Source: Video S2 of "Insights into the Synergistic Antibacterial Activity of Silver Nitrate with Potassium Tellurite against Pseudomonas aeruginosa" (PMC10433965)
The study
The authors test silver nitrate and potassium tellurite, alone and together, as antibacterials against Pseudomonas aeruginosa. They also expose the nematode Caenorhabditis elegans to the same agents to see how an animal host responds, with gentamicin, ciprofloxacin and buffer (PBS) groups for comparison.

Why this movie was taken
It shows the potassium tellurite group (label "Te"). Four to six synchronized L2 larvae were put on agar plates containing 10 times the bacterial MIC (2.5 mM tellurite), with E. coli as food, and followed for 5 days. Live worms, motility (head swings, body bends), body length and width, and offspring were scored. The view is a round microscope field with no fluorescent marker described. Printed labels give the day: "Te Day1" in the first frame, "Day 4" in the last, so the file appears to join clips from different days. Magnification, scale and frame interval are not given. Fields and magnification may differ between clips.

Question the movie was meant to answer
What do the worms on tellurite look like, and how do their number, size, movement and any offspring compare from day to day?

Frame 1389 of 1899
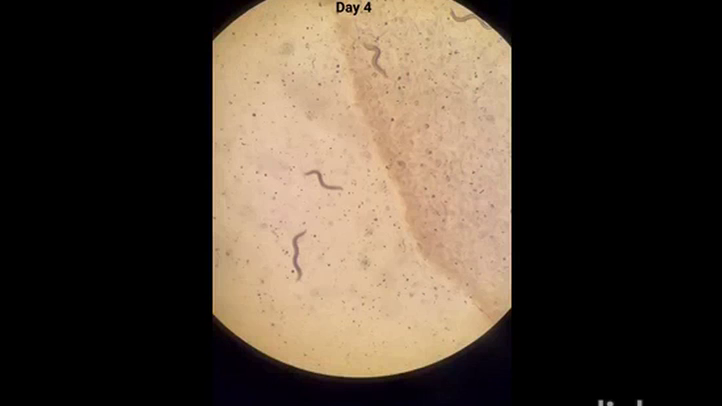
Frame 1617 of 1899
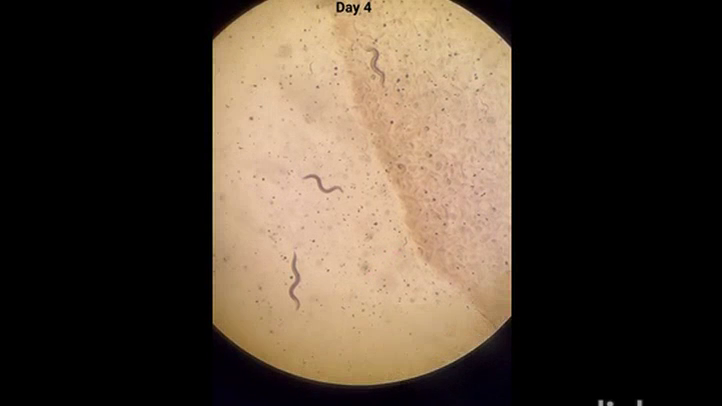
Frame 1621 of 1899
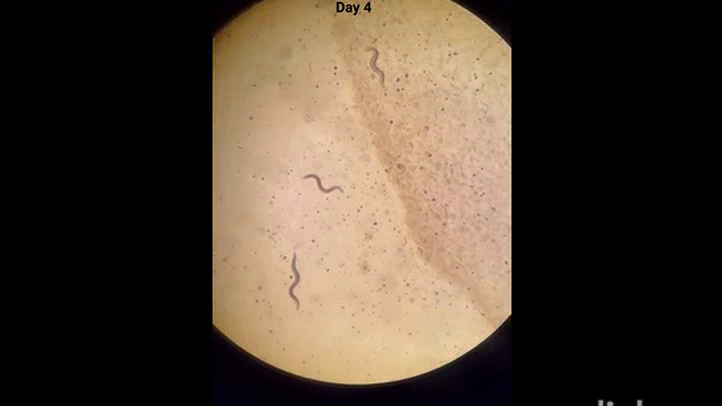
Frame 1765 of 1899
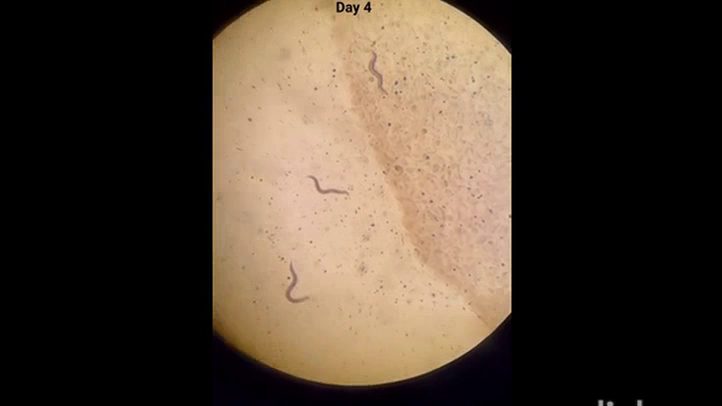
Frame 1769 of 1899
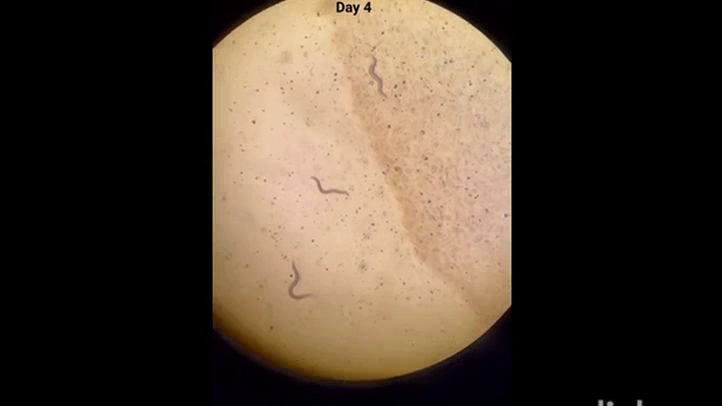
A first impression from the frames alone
Offspring appear on day 4, but only as a few similarly tiny larvae with no intermediate sizes. Seen: three tiny bodies, about a quarter of the large worms' length, bend and crawl. With four large worms early in the clip, this exceeds the four to six founders. No animals of intermediate length are recognizable. Established: well-fed L2s usually become egg-laying adults in about two to three days, and early hatchlings would then have grown through a stage or more by day 4. Inference: reproduction occurs on tellurite, but hatching may have begun only recently or brood size may be low. A one-size group fits delayed egg laying, larval growth arrest, or simply a small field.

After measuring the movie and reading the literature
First hatchlings appear on day 4 everywhere
The three tiny young worms seen on day 4 of tellurite are real, but tiny young with no recognised intermediate sizes are seen on day 4 in all five filmed groups including the untreated control, which fits hatching having just begun, and the paper itself reports that onset and lower reproduction on tellurite.

The test this claim most needs, timed whole-plate counts of eggs and staged larvae, cannot be run on these movies: there is one selected field per group per day. What follows is limited to the five filmed groups.

On day 4 of tellurite the field holds three complete large worms, a fourth at the edge early on, and three tiny ones. Two tiny worms carry the authors' arrows; the third crawls unmarked in the lawn. All three change shape by eye, but a numerical test against 263 debris patches supports only two of the three, one narrowly; the rim larva does not pass. They measure about 9-15 px with an error of about 2 px, beside adults of 44-56 px, roughly a quarter. At nearly the same field radius the two arrowed day-1 founders were about 27 and 19 px. The larvae are clearly shorter than the first; some traces overlap the second. Calling them first-stage is therefore inference.

The first reader offered delayed laying, arrest or a small field on tellurite. The buffer control shows the same size pattern: 12 traced larvae at 0.21 of adult length and no recognised intermediates. Across groups, 5 of 5 day-4 fields show tiny larvae only, and 5 of 5 day-3 fields show none that I could recognise. Two cautions go against a perfectly uniform class: silver larvae are relatively longer (0.25-0.32), and one control larva reaches 0.31. The reader's refutation test asked for an equally sparse and tiny brood on buffer; tiny is met, sparse is not. The simplest account is a shared clock, with hatching only just begun when day 4 was filmed. That early hatchlings should already have grown a stage is thus not supported.

Fewer larvae on tellurite (3 against at least 12) is in the expected direction but is one field, at lower resolution, half over textured lawn; silver also shows 3. The paper already plots it: Fig 8 puts 3 of 3 tellurite repeats below control on days 4 and 5, with no difference on days 1-3. The supplement says regeneration started after day four, and the reply to reviewers says new generations start on day 4. Methods warn that food dies on day 1 and offspring would not mature, so arrest through lack of food, known for first-stage larvae, stays a rival. Fig 9 has no offspring data; Figs S8 and S9 could not be displayed, but their text suggests hatched larvae inside tellurite worms.

Cause is untested: later laying, fewer eggs or retained eggs all remain possible. The finding is real, ordinary, and in its essentials reported by the source.

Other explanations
1) Hatchlings arrested by lack of food. For: Methods say food dies on day 1 and offspring would not mature; L1s hatched without food arrest. Against: authors place food run-out at the end of the experiment; PBS larvae, without an antimicrobial, are equally small. Untested; about 0.12 as main cause on day 4. 
2) Tellurite-specific larval arrest. For: tiny larvae on tellurite. Against: same relative size in PBS and gentamicin. About 0.03. 
3) Tellurite-specific delay in laying. For: 3 larvae against 12 traced in PBS; growth below PBS in Fig 8 on several days. Against: larvae already present on day 4, as in PBS; 24 h sampling cannot resolve less. About 0.15 as contributor to the low number. 
4) Smaller brood or retained eggs on tellurite. For: Fig 8; the supplement suggests hatched larvae inside tellurite worms. Against: single field, and Te is filmed at lower resolution. About 0.5 as contributor. 
5) Field choice or resolution alone explains the low number. For: lower-resolution field half covered by lawn. Against: gentamicin, at still lower resolution, gave at least 7; Fig 8. About 0.35. 
6) Debris or founders. Against: shape change, shorter than the larger founder. For: rim larva not separated by the motion number; overlap with the smaller founder. About 0.04.

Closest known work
Nearest: PMC10433965 (the source, opened): same worms; reports onset about day 4, reduced regeneration on tellurite and non-maturing offspring. What is left as new is only the descriptive remark that day-4 offspring form one tiny size class in 5 of 5 filmed groups. PMC3435313 (opened): L1s hatched without food arrest for about two weeks; no toxicant, total starvation. PMC7910432 (opened): PFA-killed OP50 slightly delays development, brood not different from live OP50 but slightly lower than mock-treated; different killing method. PMC10514698 (opened): PFA-killed but not UV/antibiotic-killed food gave smaller L4s; no metal. PMC8664432 (opened): about 90% of progeny within 72 h of adulthood; timing only. PMC10094302 (abstract only): silver reproductive toxicity. My tellurite-nematode searches returned only the source as a direct match.

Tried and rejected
Motion maps found larvae in gentamicin and PBS, but debris jitter swamped the tellurite clip. Patch self-similarity failed for the rim larva. Endpoint jitter showed the lengths are too noisy to compare the three larvae with each other or to stage them. Whole-plate brood counts, egg timing and staging cannot be done from these files. Field-radius fits failed on some day-2 and day-3 frames. A check used a wrong crop.

